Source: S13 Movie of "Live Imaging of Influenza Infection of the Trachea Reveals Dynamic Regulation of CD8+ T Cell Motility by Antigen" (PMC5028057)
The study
The authors image the trachea of living, anaesthetised, ventilated mice by multiphoton microscopy, between the cartilage rings, on different days of influenza infection, and measure how CD8+ T cells move there.

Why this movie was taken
It is a closer, higher-resolution (512p) view of T cells on day 8 after infection. C57BL/6 mice received spleen cells from OT-I x GFP donors, whose CD8+ T cells recognise the OVA peptide SIINFEKL, and were then infected intranasally with influenza X31-OVA-I, which carries that peptide. Green is GFP in the transferred T cells. The second harmonic (collagen) signal has been removed, so other tissue is not shown. Single panel. The printed clock runs from 0 to about 39 min 28 s; there are about 22 distinct frames. No scale bar is visible. The day comes from the caption; the main text cites the movie numbers less consistently.

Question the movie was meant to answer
What do individual CD8+ T cells look like in the infected trachea on day 8, and how, if at all, do they move?

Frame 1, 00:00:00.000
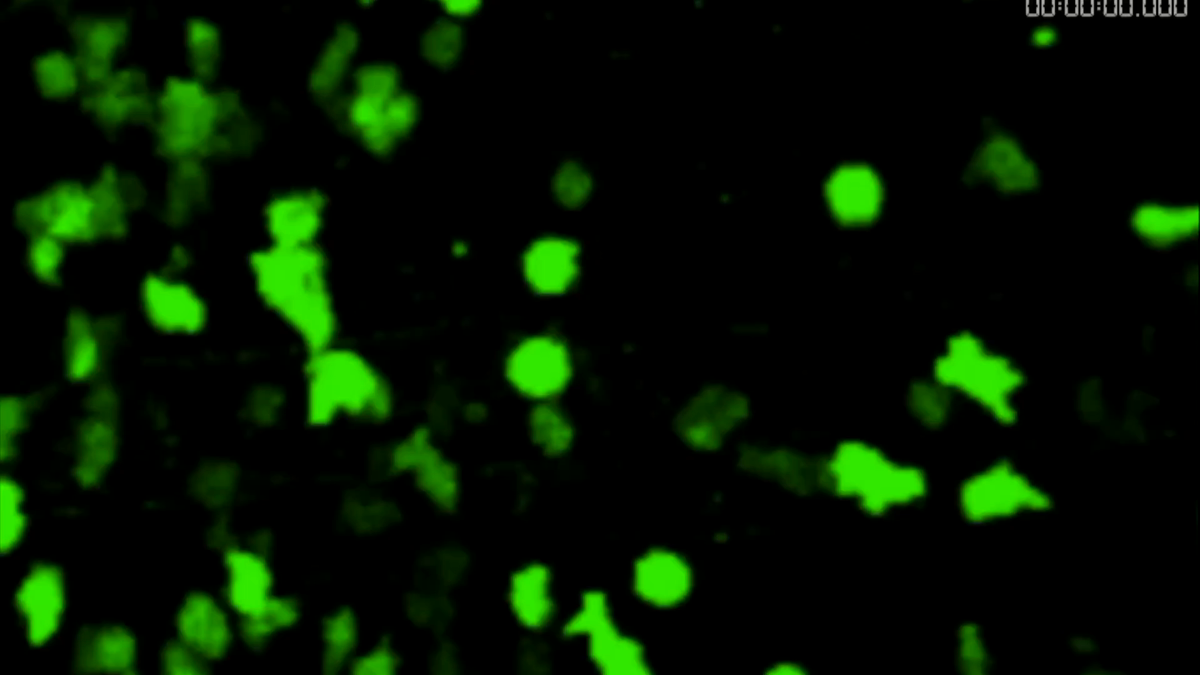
The infected trachea is filled with effector CD8+ T cells, the progeny of a small transferred OT-I population. From other work, such cells are primed in the draining lymph nodes, where dendritic cells display SIINFEKL on the MHC molecule H-2Kb. They multiply for several days, then leave the blood for the inflamed airway. There they crawl by actin-driven shape change, guided by chemokines and, in some tissues but not all, by integrin grip on matrix (PMC5647329), and scan cells for the same peptide. Recognition normally raises calcium, slows the cell and lets it deliver perforin and granzymes. In this model T cell numbers peak at day 8 and virus is cleared between days 8 and 9 (PMC7444504), so the movie asks whether these cells are still roaming or have settled.

GFP marks dozens of donor cells here, so recruitment and expansion are well advanced. The T cells are not in one uniform state: several are smooth and almost spherical, while neighbours are elongated, lobed or drawn into short pointed projections, as expected of crawling or probing cells. The round ones may be arrested, preparing to divide or dying; one frame cannot say. Some cells touch or overlap in clumps, and fainter ones probably lie deeper. Epithelium, vessels, matrix and infected targets are unlabelled, so what each T cell contacts is unknown.

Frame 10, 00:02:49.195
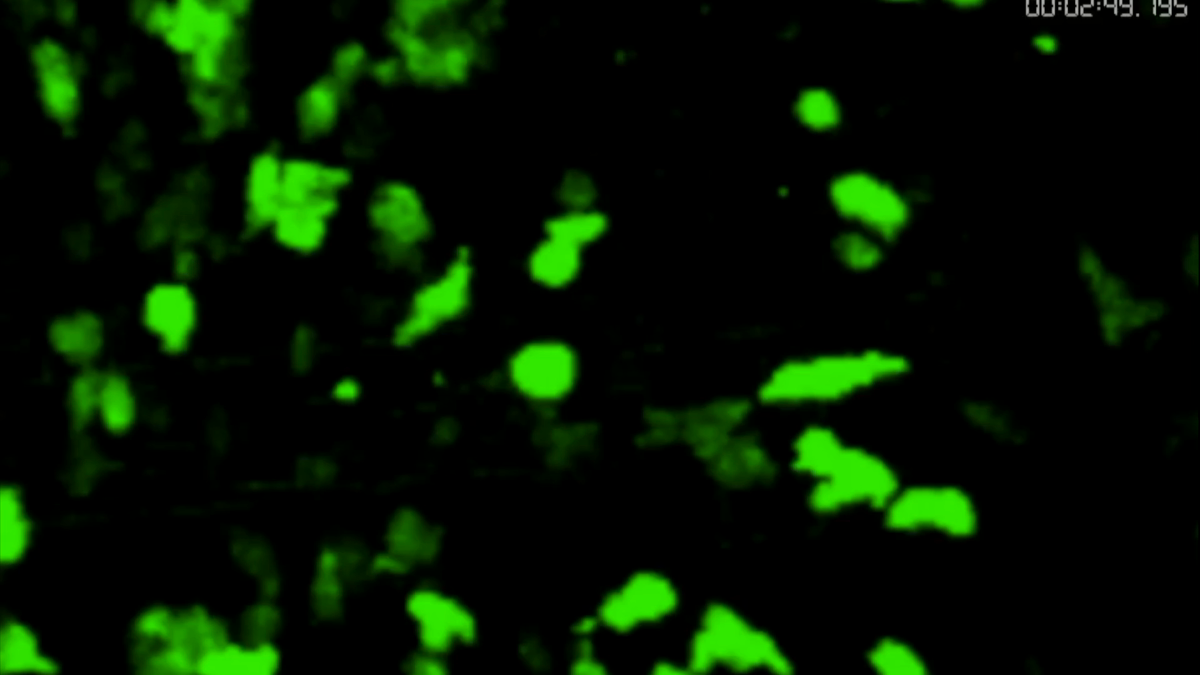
The CD8+ T cells are not settled: within 2 min 49 s much of the population has crawled or reshaped, while a few cells hold their place. One round cell in the middle of the group and a compact cell among the crowded neighbours stay almost where they were, so tissue drift cannot explain the rearrangement. Around them, the chain of three touching cells has broken up or moved away, and a stretched, tapered T cell now lies where none was before, the form expected when actin pushes the front and myosin pulls in the rear.

Roundness looks reversible. At two sites that held spherical cells there are now elongated or lobed ones, probably the same cells resuming movement, though replacement is possible. The stationary round cell may be held by antigen or simply pausing. A second bright body now touches another near-stationary cell, more likely a passing neighbour than a division. No frame falls within this gap, so many identities, paths and speeds are uncertain.

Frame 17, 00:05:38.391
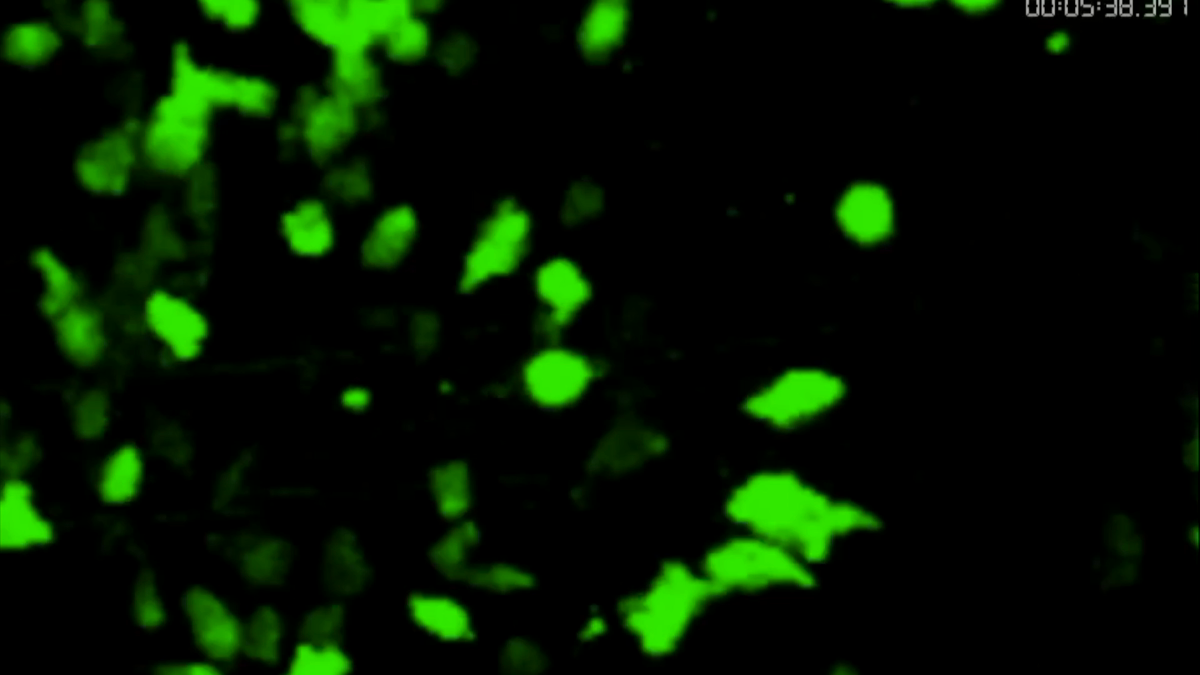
The T cells keep exploring while a minority stays anchored. The round central cell has now held its position across all three frames, moving only with the slight tissue drift shared by small immobile fragments in the GFP channel, probably cell debris though their origin is unknown. That fits prolonged arrest, perhaps on a peptide-bearing target, though no target is labelled. The second bright body has left its near-stationary neighbour, which supports a passing contact rather than division.

The long spindle cell has shortened and thickened, mostly because one end pulled in while the other barely advanced. Myosin-driven retraction of a crawling cell's rear would do this. Below it, two T cells now have broad bodies and thin points trailing the same way, probably blunt fronts and narrow rears, although their identities across the gap are uncertain.

Rounding also runs in the other direction: near the sparse edge, an elongated cell has probably become spherical in place, its dim neighbour gone. T cells therefore seem to alternate between crawling and pausing, though replacement remains possible.

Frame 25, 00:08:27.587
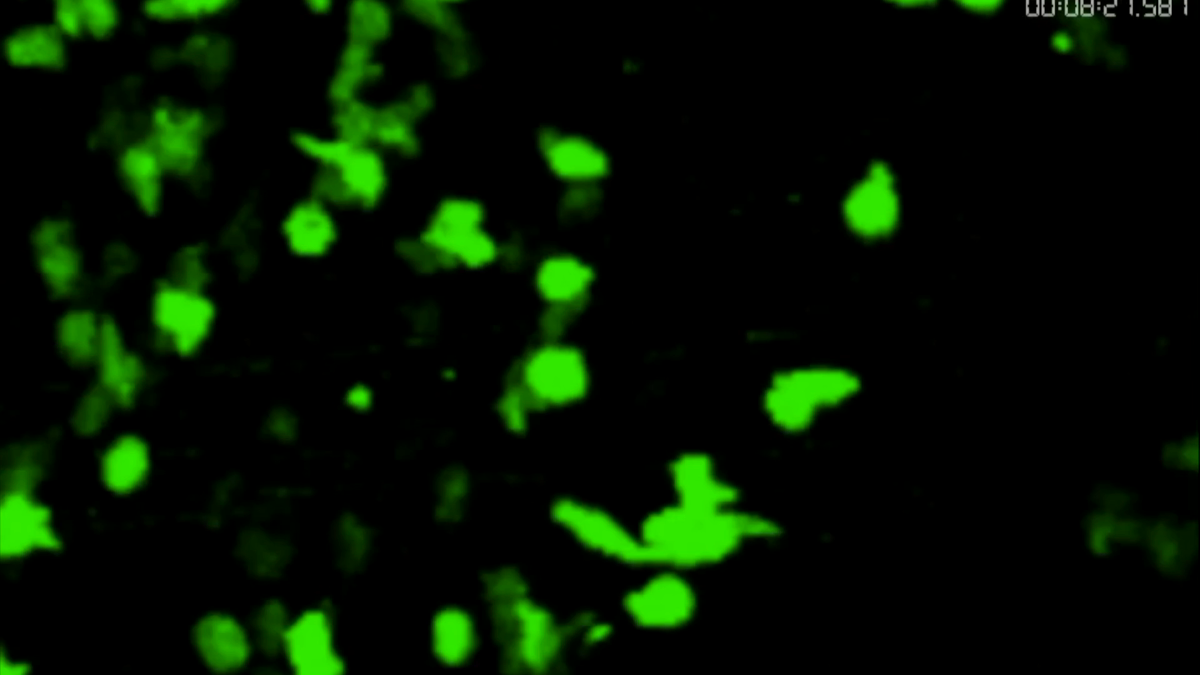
The T cells in the lower group have moved on blunt end first, which supports the earlier guess that their thin points are trailing rears. In less than three minutes, bright bodies have shifted by more than a cell length toward the denser population. One still trails a point behind it, and another is now a long cell with a broad end leading and a thin tail. They touch or overlap as they go, so exact identities are uncertain. Actin growth at the front and myosin contraction at the rear would produce this polarity. Elsewhere the population is quieter: about half of the bright T cells have kept their places, up from about a quarter before.

The spherical cell near the sparse edge has put out a short projection without leaving its site. Its rounding was therefore probably a pause, with protrusion now restarting, rather than death. The spindle cell has bent into a lobe and an arm with little net travel, so shape change need not mean migration.

The central round cell remains anchored in this fourth frame, while a dim T cell or process appears against its side. Its dimness suggests another depth, so contact is uncertain; if they touched, that alone has not dislodged the anchored cell.

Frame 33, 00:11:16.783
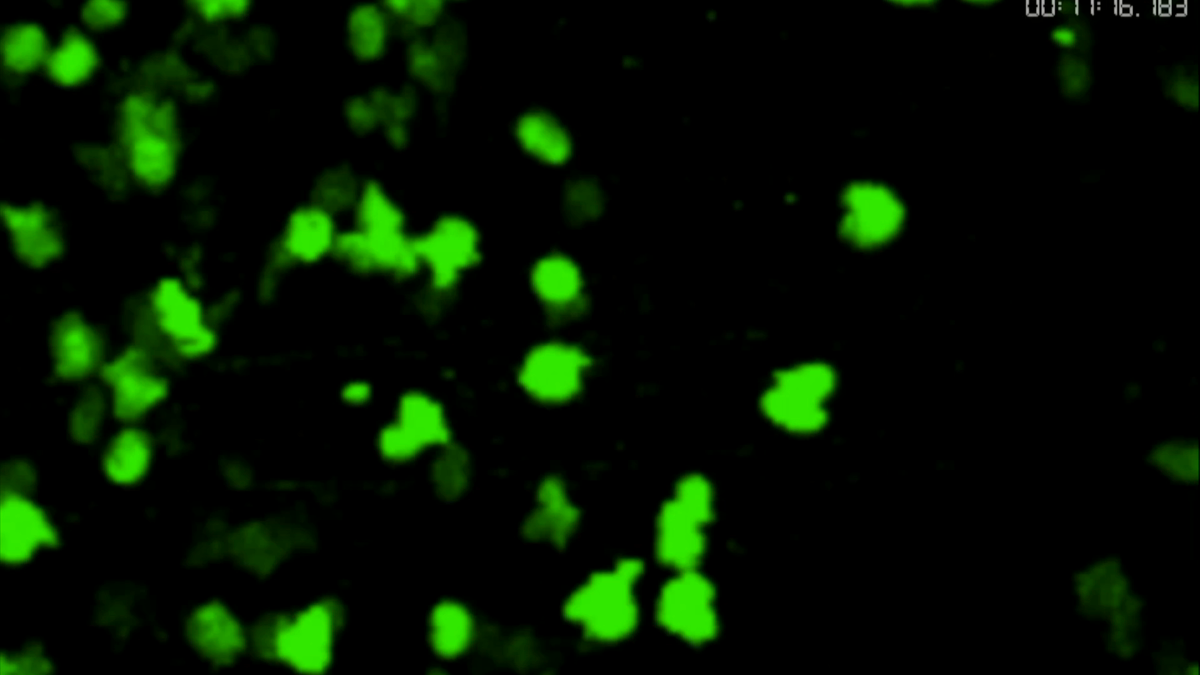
Most T cells are now holding: about 70% of the bright ones lie within half a cell diameter of where a cell lay in the last frame, against about a quarter in the first two intervals. The slowing covers both the crowded group and the sparse side, so a shared tissue signal is possible, though nothing here reports one.

The strong front-rear polarity of the lower group was transient. Its overlapping, long-tailed bodies have resolved into three thick cells, with no long tail left. Myosin contraction pulling in the rears would explain this, but crossing paths hide who went where, so I cannot confirm that they kept heading toward the denser population. One may be the bright lobed cell now in a formerly empty gap there; arrival from another depth is equally possible.

At the sparse edge, the spherical cell has lost its projection and broadened without leaving, which corrects my suggestion that it was restarting: it was probing in place. The former spindle has likewise drawn in its arm and stayed.

The central round cell remains at its site, now with small points on its surface, and its dim neighbour has gone. Anchoring leaves the cell cortex active, as expected of a living, arrested cell, whether or not antigen holds it.

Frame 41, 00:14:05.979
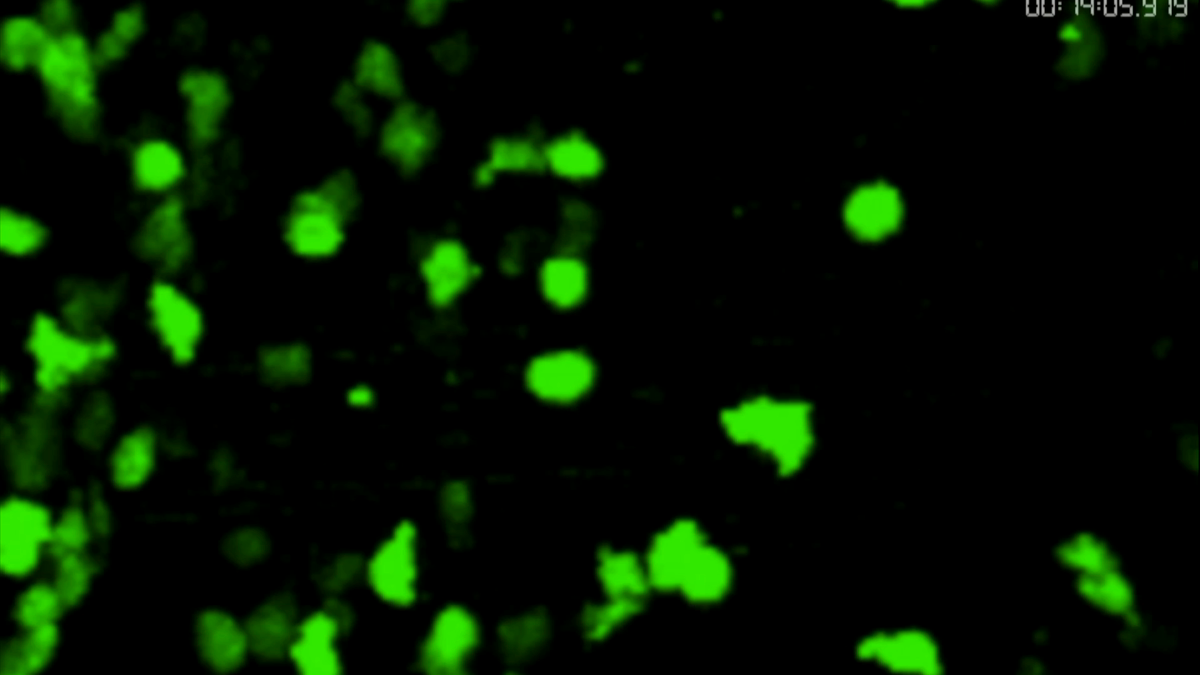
The T cells still split into roamers and anchored cells, and the anchored ones keep remodelling their surfaces. The central round cell has lost its points and become a smooth oval without leaving its site, and the nearby compact cell also holds while one faint partner disappears and another appears beside it. The sparse-edge cell has returned to a smooth sphere. Such reversible probing fits living, arrested cells with an active actin cortex, though antigen remains unproven.

The former spindle, which had stayed put, has now spread into an angular shape and shifted by roughly half a cell length, so its pause was temporary. The bright lobed cell has left the gap; a cell farther down with a point toward that gap may be the same one, trailing its rear.

In the lower group, two bright bodies now overlap as a lobed pair. They were separate cells beforehand, so contact is likelier than division. A dim T cell near the sparse margin has brightened, probably by changing depth.

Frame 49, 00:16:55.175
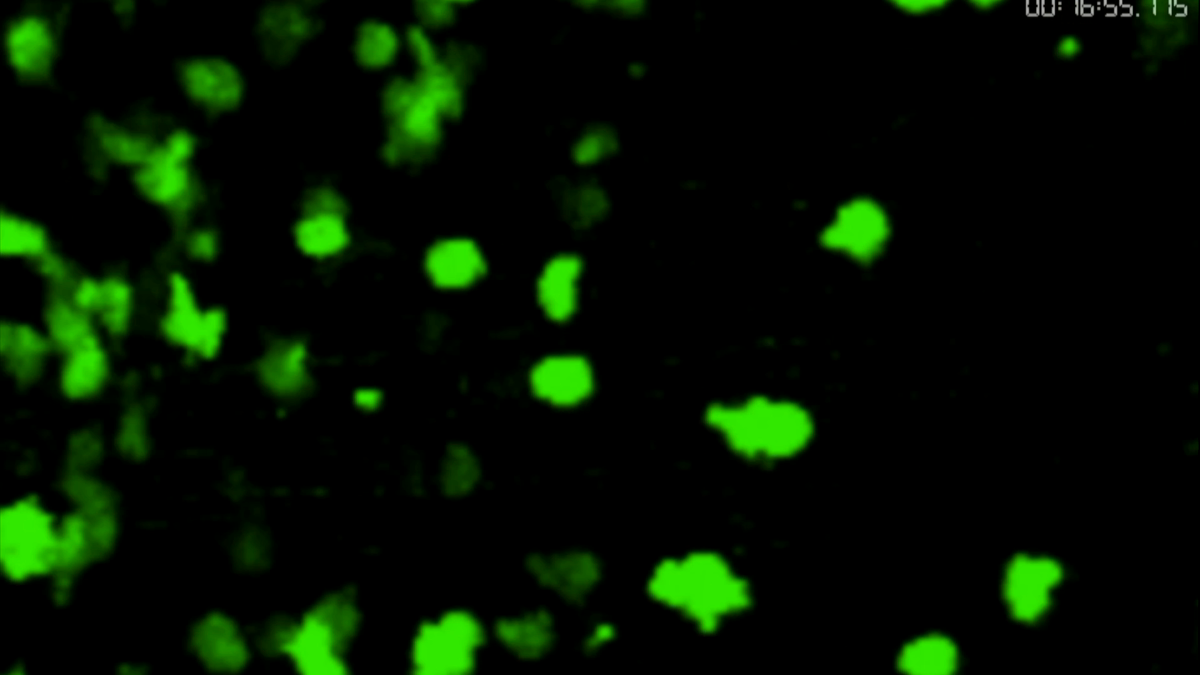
The T cells are still switching between holding and crawling, and one long-held cell may be loosening. The sparse-edge sphere has pushed out a blunt point toward the denser population and moved about a quarter of its diameter the same way, against the slight drift of the GFP fragments. Earlier probing left it in place, so this could be the start of crawling, if it lasts.

The former spindle has gathered into a rounded body with one narrow arm and little net travel. Beside the central cell, which still holds, one T cell has rounded up while another has become bean-shaped, so neighbouring cells are not changing in step.

Other cells travel. The two bright cells that touched above the central cell have left, and a two-lobed cell at the sparse margin has probably become the compact one over a cell length away. The lower pair is now one ragged mass, so contact persists; its dimmer neighbour may have joined it or moved deeper.

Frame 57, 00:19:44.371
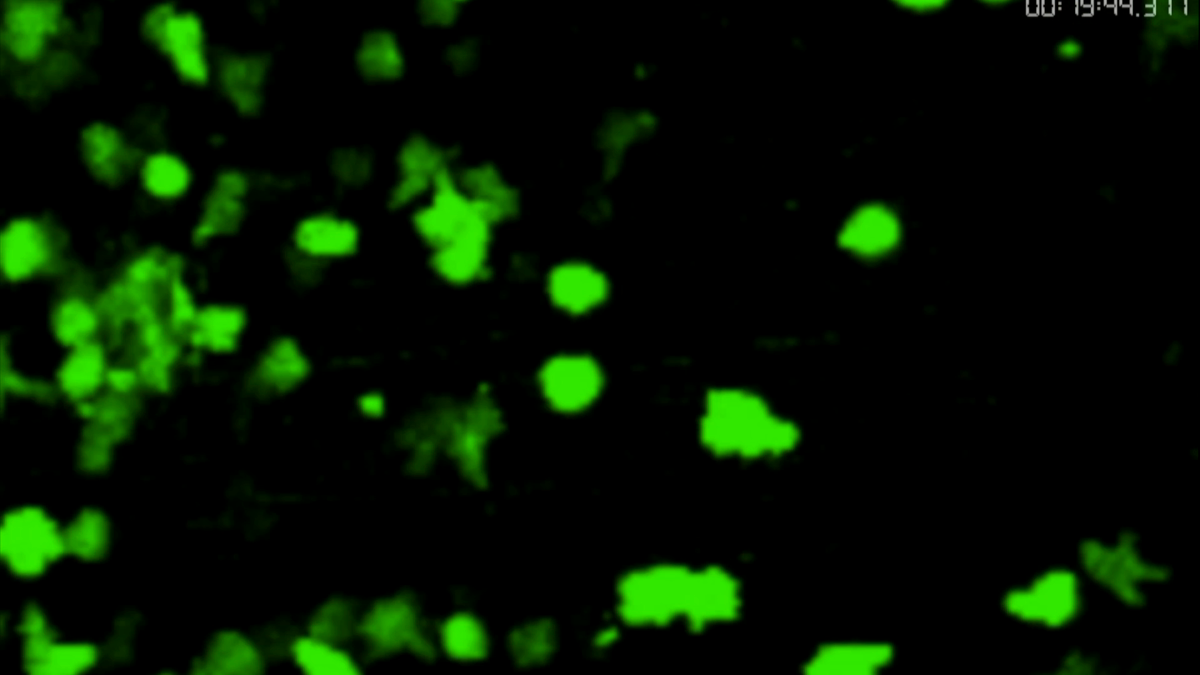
The T cells are at their quietest so far: about four in five bright cells have stayed within half a cell diameter, yet one of them shows its body following its protrusion. The former spindle has filled out where its narrow arm lay, drawn in its opposite side and kept a narrower point there. The arm was probably a new front, with actin extending it before myosin pulled up the rear.

The sparse-edge cell has mostly withdrawn its point and, allowing for drift, lies close to where it was before that probe, so my suggestion that it was starting to crawl was wrong: this was another probe. The central cell holds and is round again, while its bean-shaped neighbour has also rounded up.

Above them, a clump has left its site and a larger group now surrounds or covers the place of the other rounded neighbour. Convergence is likely, but identities are uncertain. The lower pair remains in contact with its two lobes distinct again. Among the crowded cells, a dimmer, lacy mass has appeared, perhaps several overlapping, spread T cells; one large cell is possible.

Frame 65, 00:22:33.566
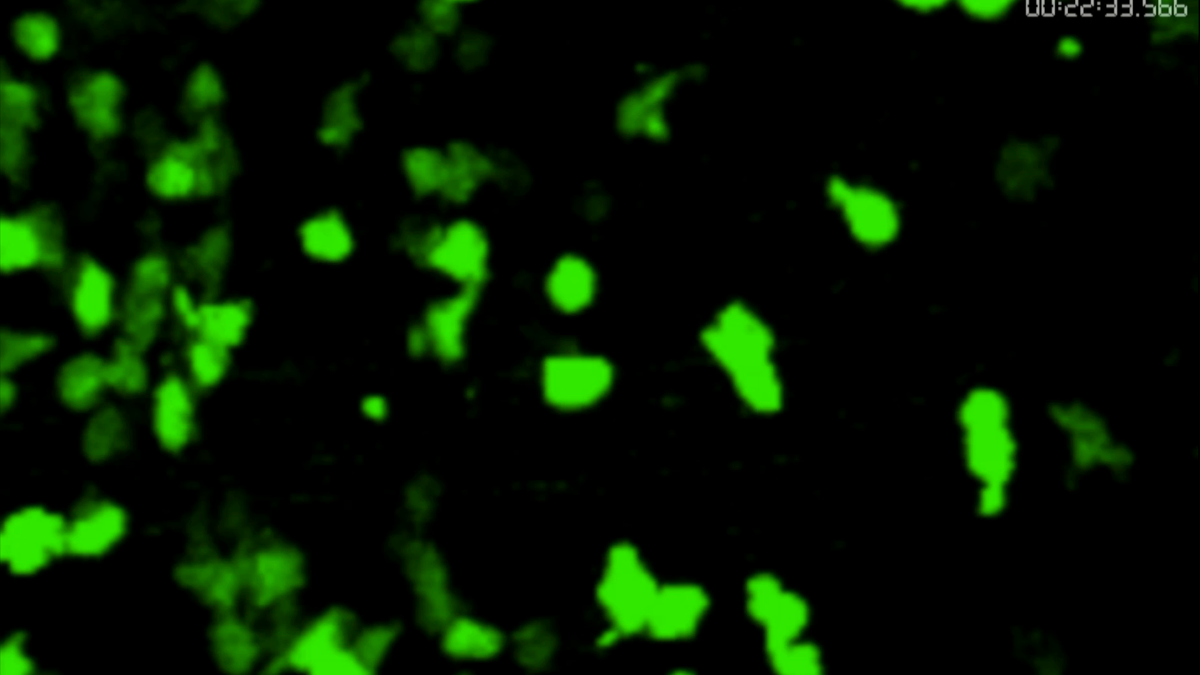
Some CD8+ T cells have entered a run of fast crawling while the held cells only reshape. At the sparse margin, the lobed bright cell has probably moved about three cell diameters, drawing a thin tail behind a blunt front. If the cell is about 10 µm across, this is very roughly 10-12 µm/min. Its dim, ragged neighbour has moved a similar way, although the GFP fragments barely shifted, so tissue drift cannot carry them. A shared chemokine cue or matrix track could guide both.

The former spindle has travelled about one body width in the same general direction, across the line of its earlier point. It probably built a new front rather than keeping that one.

The lacy mass has resolved into separate bodies, supporting overlapping T cells over one large cell. The clump above the central cells is also breaking up.

The central cell holds, broader and flat-topped, though breathing during the scan could cut that straight edge. The sparse-edge cell has again pushed out a knob, with little net travel.

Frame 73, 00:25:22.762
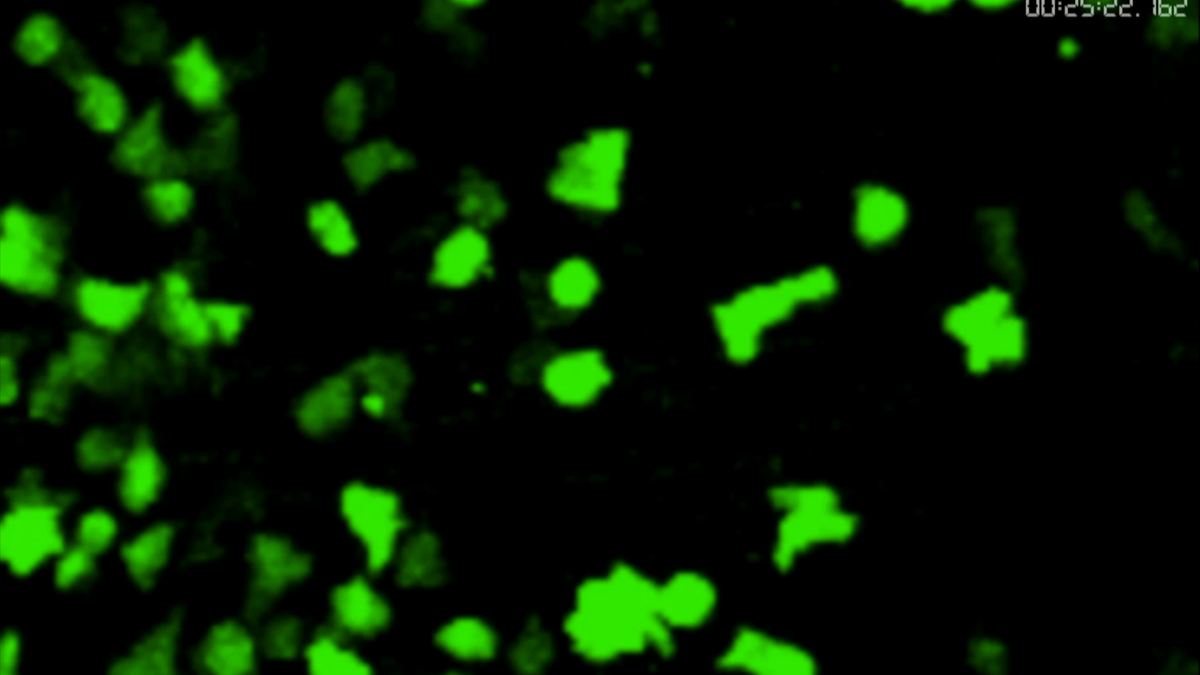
The fast-crawling CD8+ T cell has kept its direction, so this is a sustained run. The bright cell at the sparse margin has probably advanced about two more diameters toward its former blunt front, roughly 7-8 µm/min if it is 10 µm wide. Its thin tail has gone and several lobes have spread, perhaps as the rear caught up and competing actin protrusions formed. Its dim companion can no longer be identified securely, which weakens the shared-guidance idea.

The former spindle has sent a long arm across its previous axis with less net travel, so it is probably testing a new direction. Near the lower pair, a three-armed T cell occupies previously empty space, probably after crawling there from below. The pair still touch, one ragged and the other spherical, so contact does not impose one shape.

Both anchored central cells hold. The lower one has lost its flat top, consistent with either remodelling or a scan artefact. The sparse-edge cell has withdrawn its knob again, another reversible probe.

